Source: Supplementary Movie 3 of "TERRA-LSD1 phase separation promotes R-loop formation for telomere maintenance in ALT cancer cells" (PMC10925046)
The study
The authors work on human U2OS cancer cells, which maintain telomeres without telomerase (the ALT pathway). They study the protein LSD1 and the telomeric RNA TERRA, using a small chemical dimerizer (TFH) to bring chosen pieces of LSD1 to telomeres in living cells.

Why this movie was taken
It is one of a set comparing different parts of LSD1. Here the piece is the disordered N-terminal region (IDR, residues 1-170), fused to GFP and eDHFR (green). Halo-TRF1, a telomere-binding protein, is co-transfected but not shown in a colour of its own; TFH links eDHFR to Halo. The description says TFH was added after the first time point; whether the frame marked 0 min precedes the addition is not certain. Single green panel; the methods describe maximum projections of z stacks (0.5 µm spacing, 8 µm total). The printed clock runs from 0 to 239 min over 49 frames, about 5 min apart. Scale bar 5 µm.

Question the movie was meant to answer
When this LSD1 fragment is recruited to telomeres, how is the green signal distributed, and do any spots change in number, size, brightness or position over time?

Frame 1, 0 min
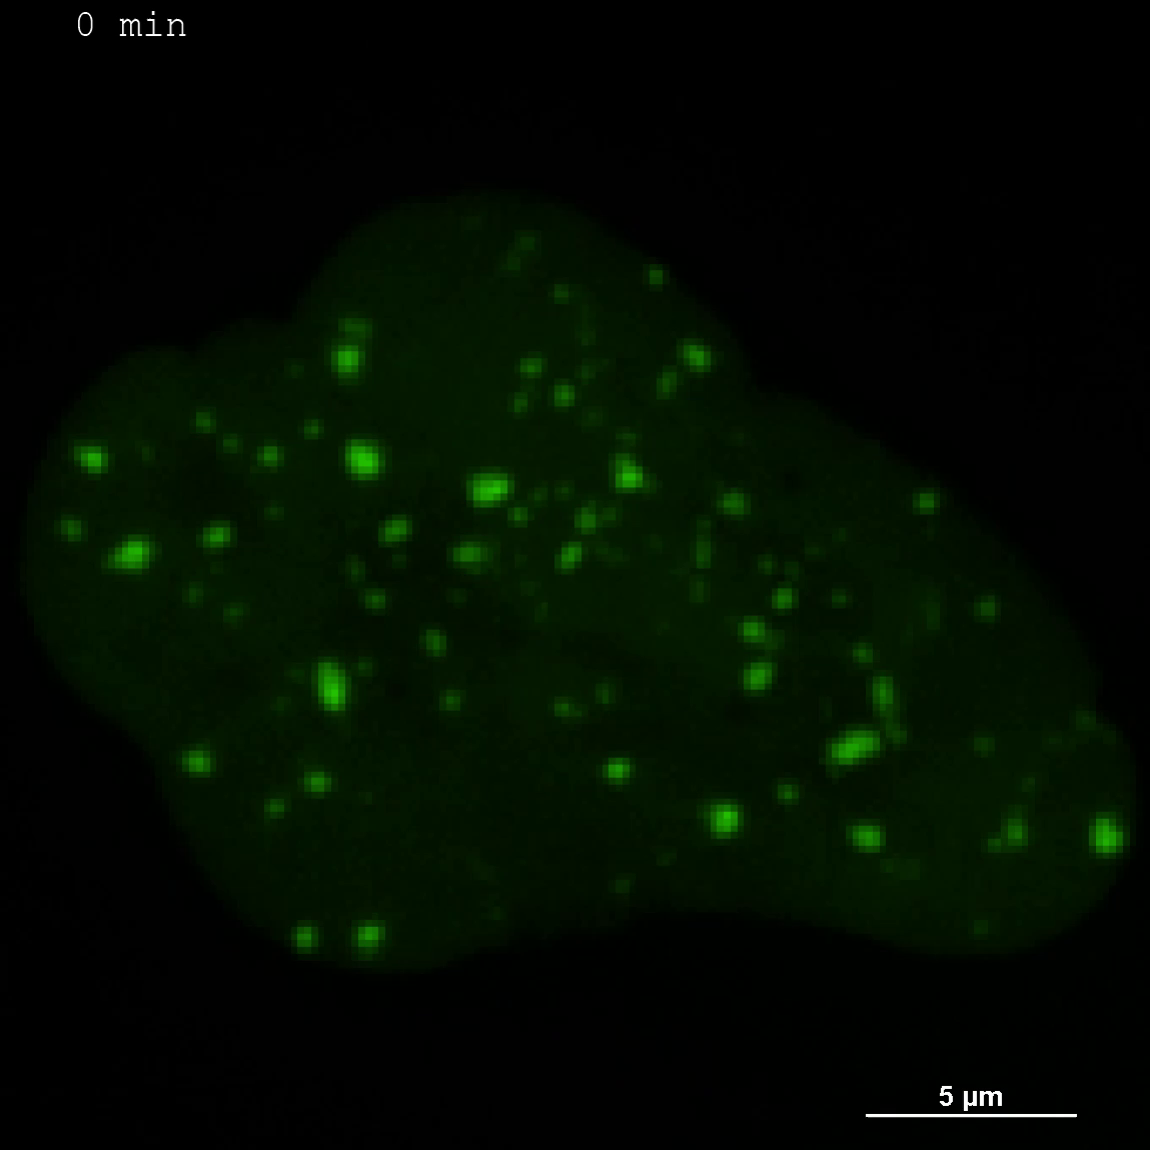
This is the nucleus of a U2OS cell, which keeps its telomeres long by recombination-based copying (ALT) instead of telomerase. ALT telomeres vary widely in length, are transcribed into TERRA, and in other studies cluster in PML bodies, where they can be used as repair templates. LSD1 is best known as a histone demethylase, but here only its disordered N-terminal tail is present, without the catalytic domain. TFH should bridge the tail's eDHFR tag to Halo-TRF1 on telomeric repeats, testing whether the tail alone can make telomeres condense, enlarge or cluster.

The fragment is already concentrated in several dozen separate foci throughout a large, lobed nucleus about 26 µm long, with only a weak nucleoplasmic pool and almost nothing outside. Nuclear confinement fits the nuclear localization signal in this part of LSD1 (residues 112–117; PMC11388019). The foci are probably TRF1-bound telomeres, but whether TFH has put the tail there is open. In companion movies of mCherry-tagged tail the signal is nearly diffuse at 0 min, whereas another GFP-tagged cell also starts with foci. So either loading is already advanced here, or the fragment gathers before TFH. Their wide brightness range fits uneven telomere length and TRF1 loading. A few elongated foci, about 1 µm long, may be neighbouring telomeres, though projection can also superimpose telomeres at different depths.

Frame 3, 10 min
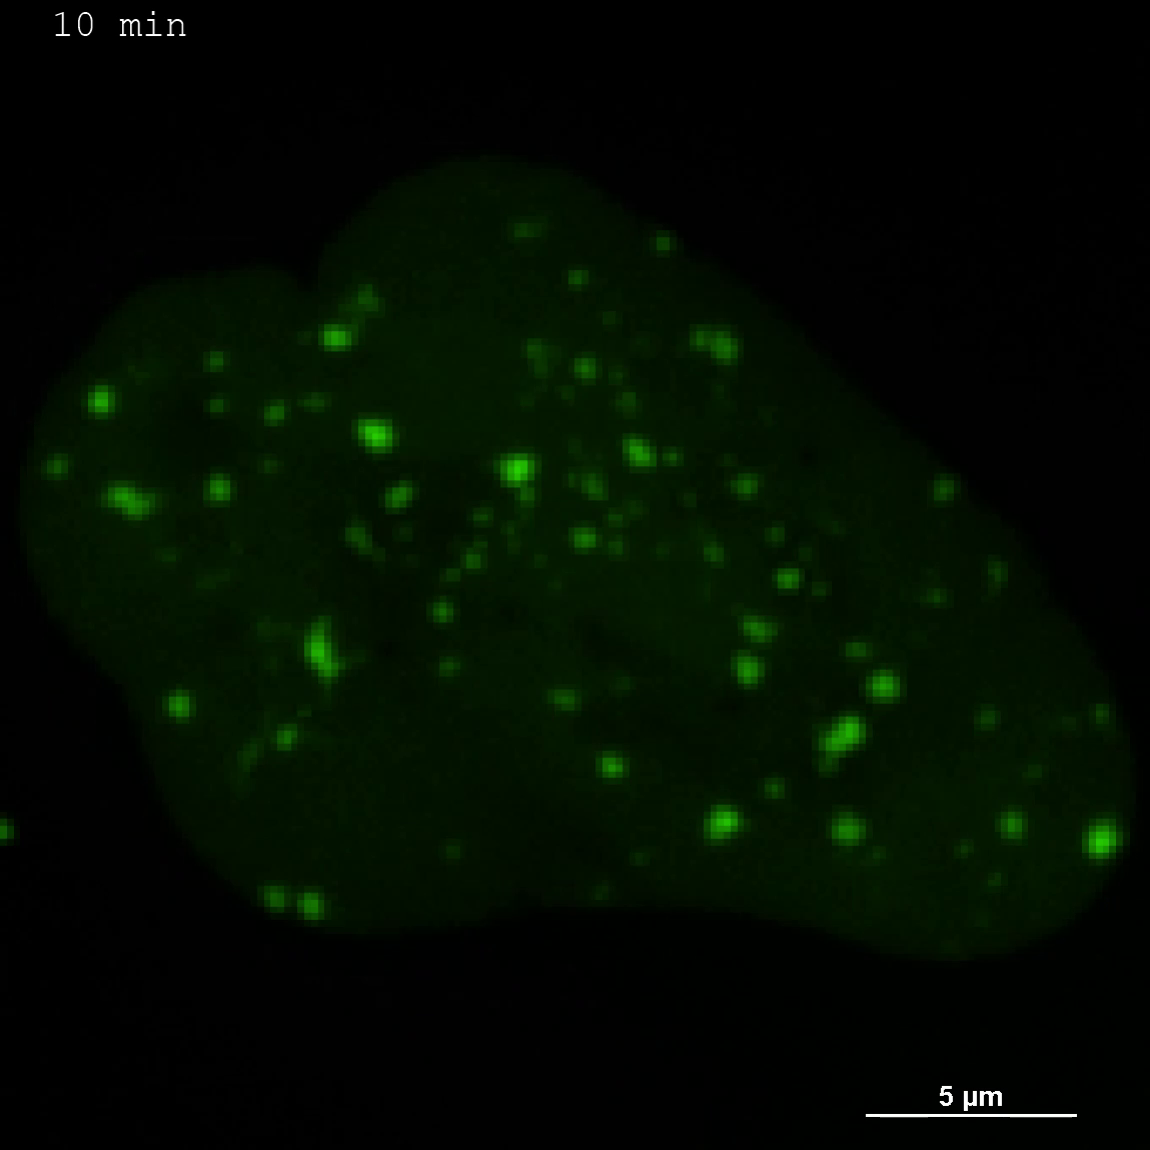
The telomeres seem to hold a nearly constant load of the LSD1 tail, while the turning nucleus carries them. The number and brightness range of foci are about the same and the weak nucleoplasmic pool is not visibly drained, so there is no recruitment jump after 0 min. In a companion GFP-tagged cell the brighter foci gain about a quarter in 9 min, so a comparable rise should show here. Recruitment may therefore be near its plateau already, though foci that formed without TFH would look the same.

The nucleus rotates by about 3°, swinging about its tapered tip, probably through cytoskeletal forces. Foci in the lobe beside the cleft are carried over 1 µm, while the one at the far tip barely moves. It also reshapes: the cleft deepens and the shoulder on the opposite side flattens.

Against this shared motion, two neighbouring pairs draw together, one from about 1.5 to 0.9 µm and another almost into contact. One elongated focus becomes compact, but two others stretch into double-lobed shapes. These opposite changes fit telomeres jostling on mobile chromatin, partly altered by projection, better than steady fusion.

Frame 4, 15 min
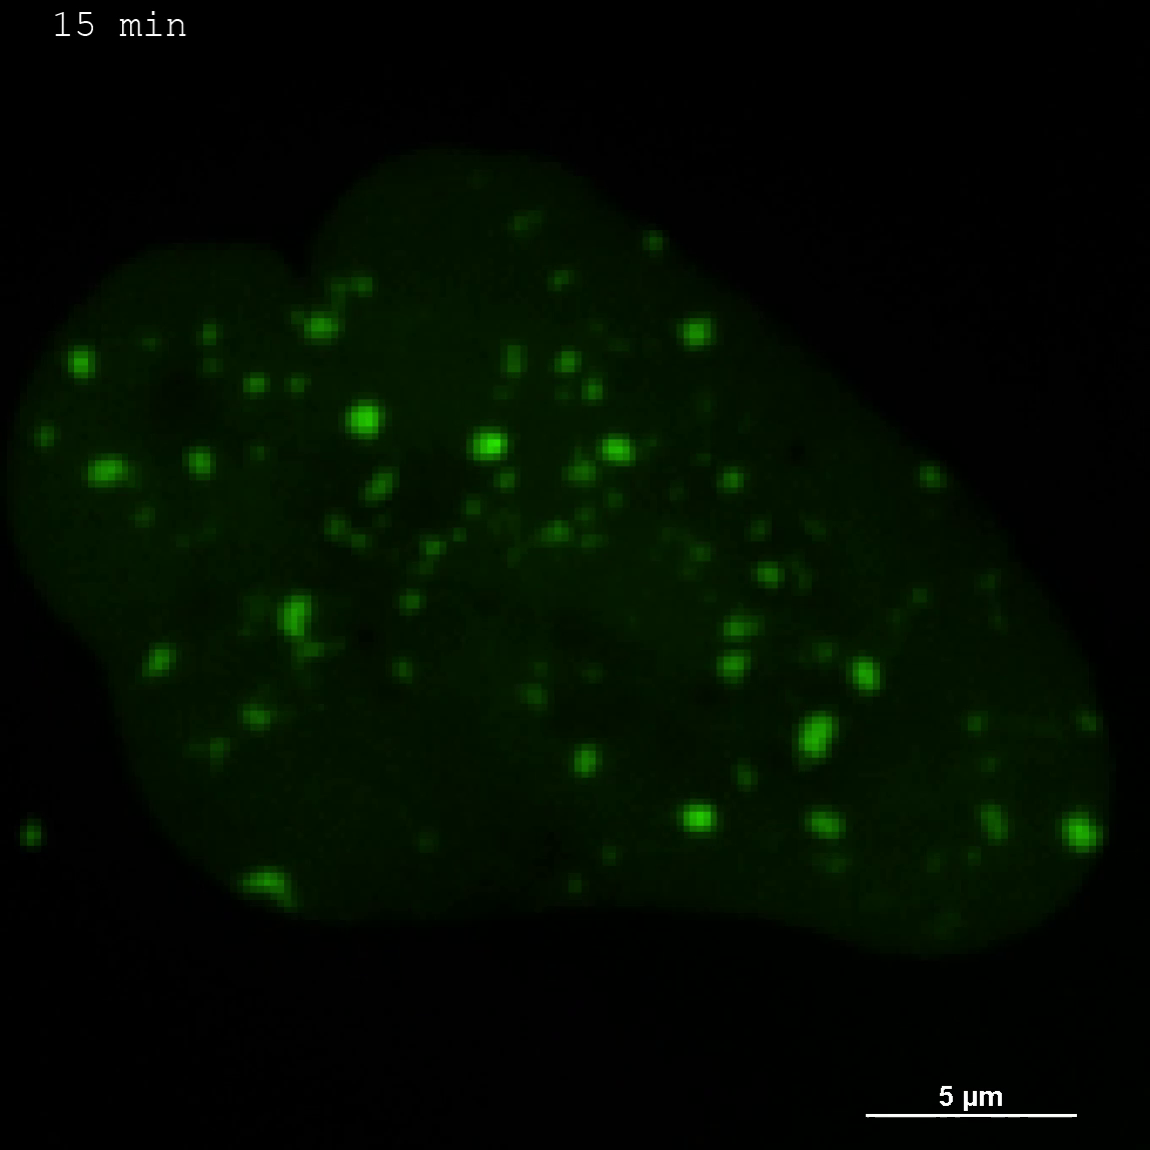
Several neighbouring telomeres now come together, giving the first plausible signs of coalescence. A touching pair near the straight nuclear edge becomes one compact focus, and two double-lobed foci, one in the cleft-side lobe and one toward the opposite end, also round up. At the nuclear margin, two foci about 0.8 µm apart become a single bent body. Weak attractions between disordered LSD1 tails could hold such neighbours together after chance contact, but projection could hide a remaining gap, so persistence is the test.

The process is not one-way: an elongated focus sheds a dim lobe, a faint one resolves into two, and a bright focus separates from its small neighbour. Local joining is therefore more likely than I suggested at 10 min, but nucleus-wide clustering is not evident.

The cleft-side lobe advances about 1 µm, more than the far end, while an unidentified focus outside the nucleus moves the opposite way, so this is real nuclear movement rather than stage drift.

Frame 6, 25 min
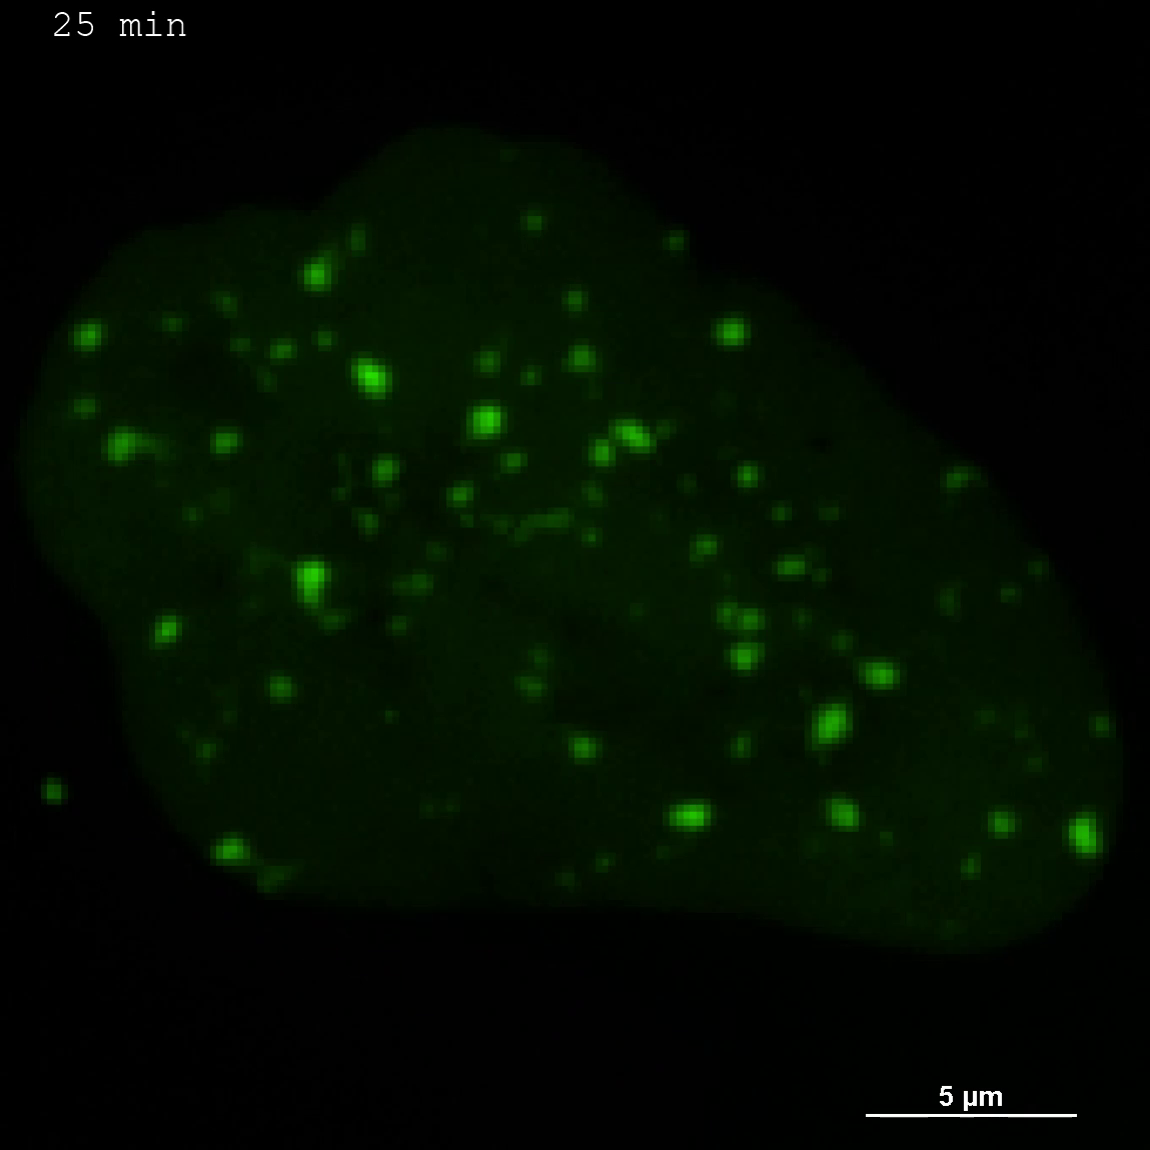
The telomeres keep exchanging contacts, and most of these prove temporary, so my suggestion of coalescence at 15 min was too strong. The bent body at the nuclear margin comes apart into a bright focus and a dim one about 1.2 µm away, and the rounded focus in the cleft-side lobe again trails a dim extension. If the LSD1 tails attract one another, that attraction is not yet enough to hold these neighbours.

Some contacts do favour joining: mid-nucleus, two foci about 0.9 µm apart draw closer stepwise and end as one compact focus, while the joined pair by the straight edge stretches briefly but stays together. Focus number and brightness remain similar overall, so telomeres are not visibly gaining tail protein.

The nucleus holds its cleft to 20 min, then largely smooths it within 5 min as a shallow notch forms on the straight edge, probably from shifting cytoskeletal forces. The telomere beside the cleft ends about 1.3 µm from where it began, whereas the far tip barely moves.

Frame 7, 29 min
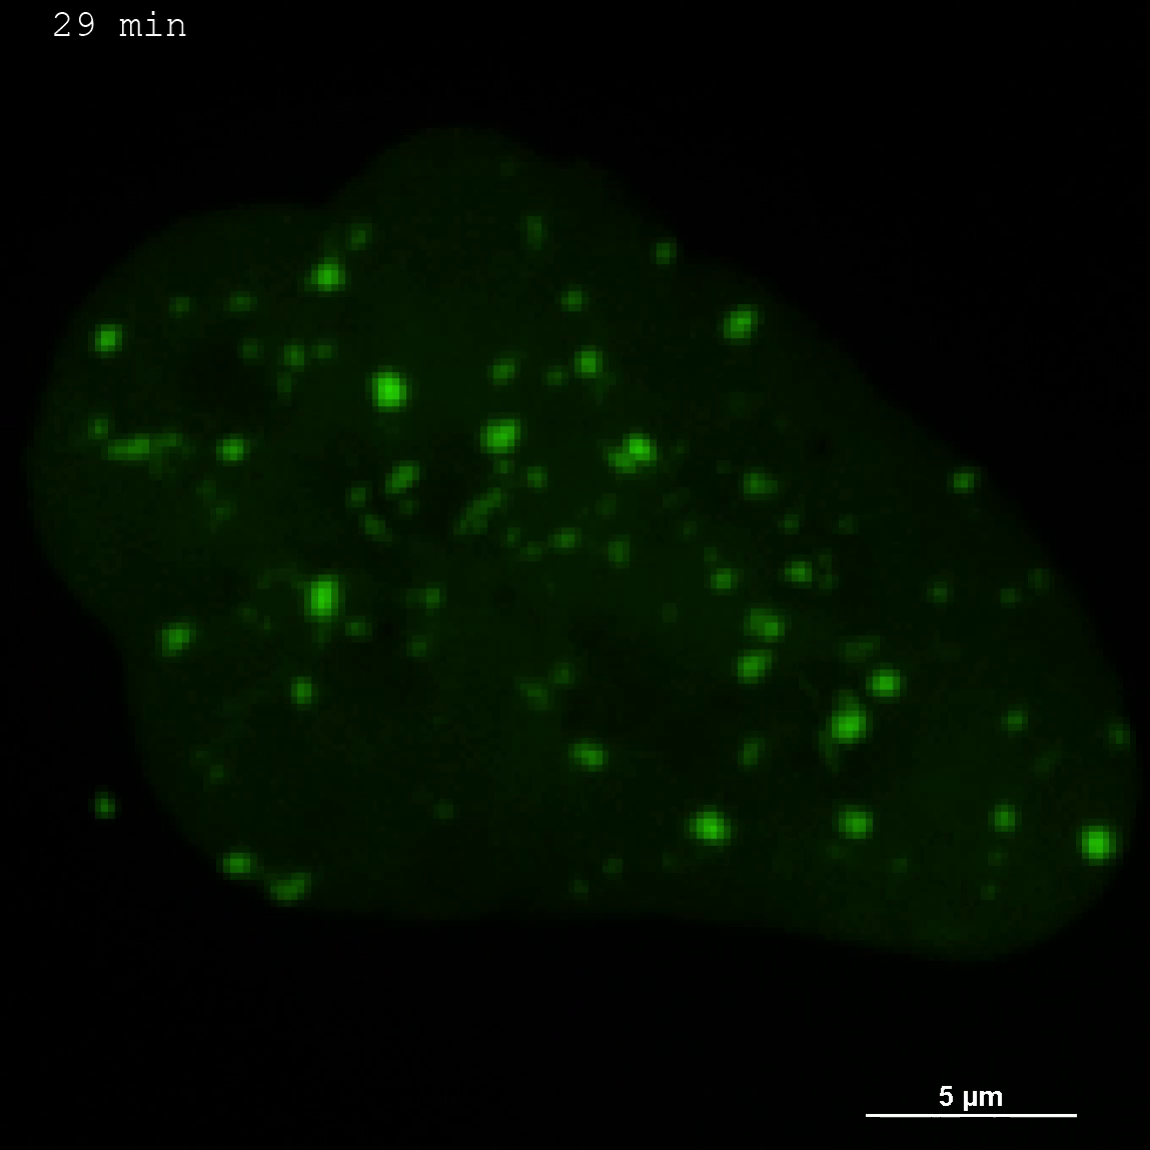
The telomeres go on jostling locally, with no nucleus-wide gathering and no obvious gain of LSD1 tail. Most foci shift together by roughly 0.3–0.5 µm, which is simply the nucleus moving. Against that, two foci in the upper-middle nucleus close from about 0.8 to 0.5 µm and now touch, though each keeps its own peak. Another pair toward the tapered end blurs into a single uneven body, while the focus just beneath stays separate. These are contacts, not yet demonstrated fusions.

Shape flips quickly the other way too. A compact mid-nuclear focus becomes a dim streak about 1.2 µm long, while a nearby streak is replaced by a compact spot. The bright focus in the cleft-side lobe likewise spreads into a dimmer streak. Such rapid reversals suggest mobile telomeres smeared while the z stack was acquired, more than liquid-like relaxation or chromatin decompaction. Some elongations and roundings I earlier read as separation or coalescence may therefore be motion.

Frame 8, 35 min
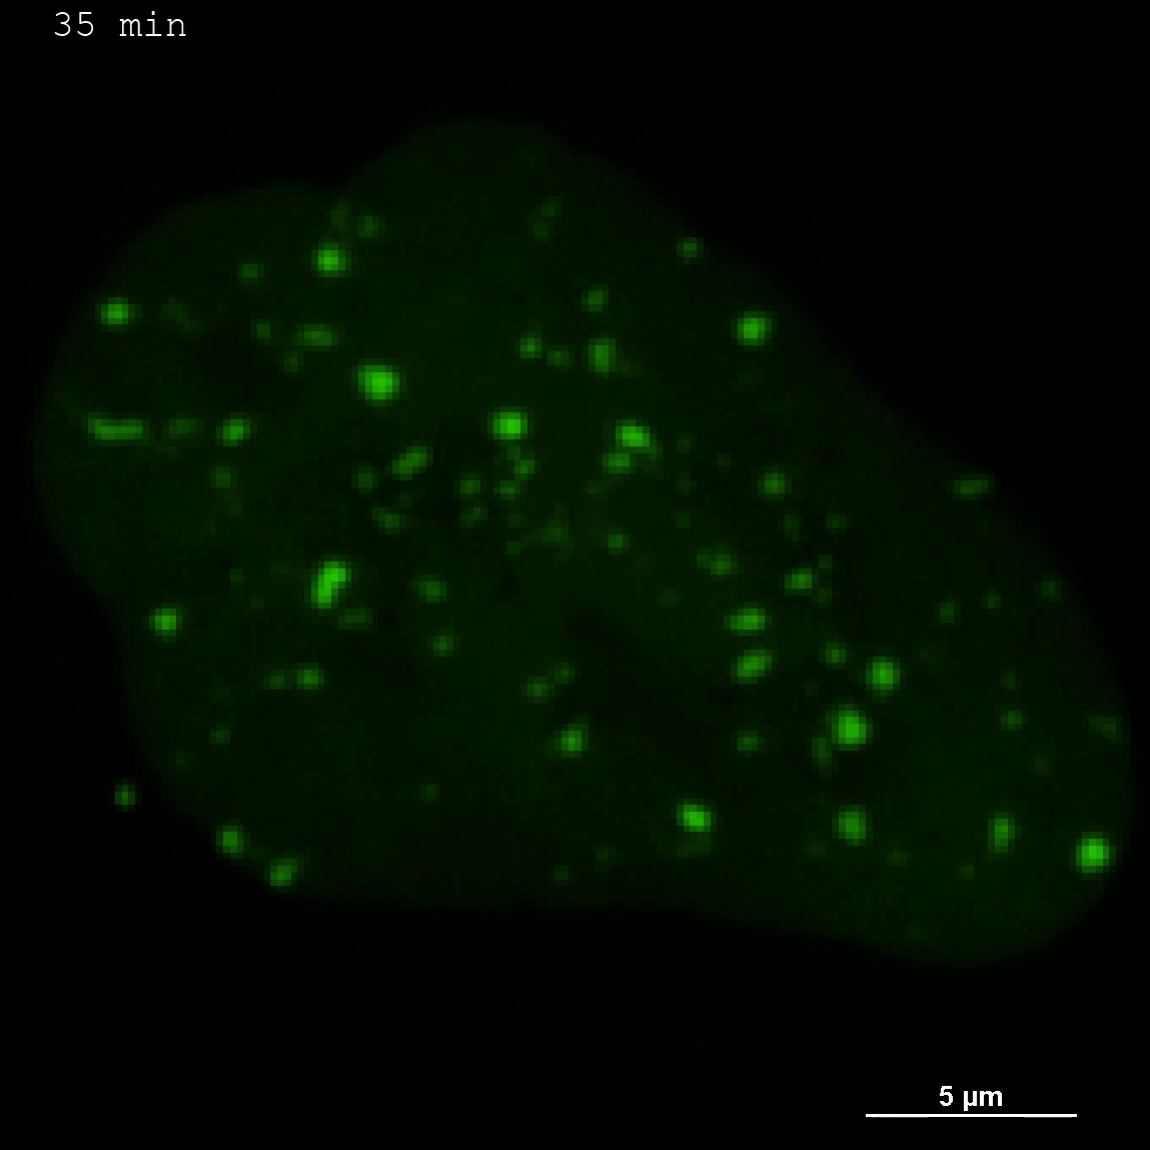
The nucleus resumes its slow turn after a pause, rotating by about 1.6° and carrying its telomeres with it: foci in the cleft-side lobe move toward the lobed margin, those on the opposite long edges slide in opposing directions, and the far tip shifts only slightly. Cytoskeletal forces probably drive this turn. The focus outside the nucleus does not follow, moving toward the nuclear edge instead.

Within the moving chromatin, the LSD1 tail still does not lock telomeres together. The touching pair in the upper-middle nucleus keeps two peaks and loosens to about 0.7 µm. The dim mid-nuclear streak resolves into two foci about 0.65 µm apart, so it was probably two close telomeres rather than the single smeared one I proposed at 29 min. Elsewhere, two dim foci in the cleft-side lobe blend into one short bar, and a bright focus becomes double-lobed, which could mean contact or partial separation. Overall focus number and brightness barely change, so neither widespread fusion nor added recruitment is evident.

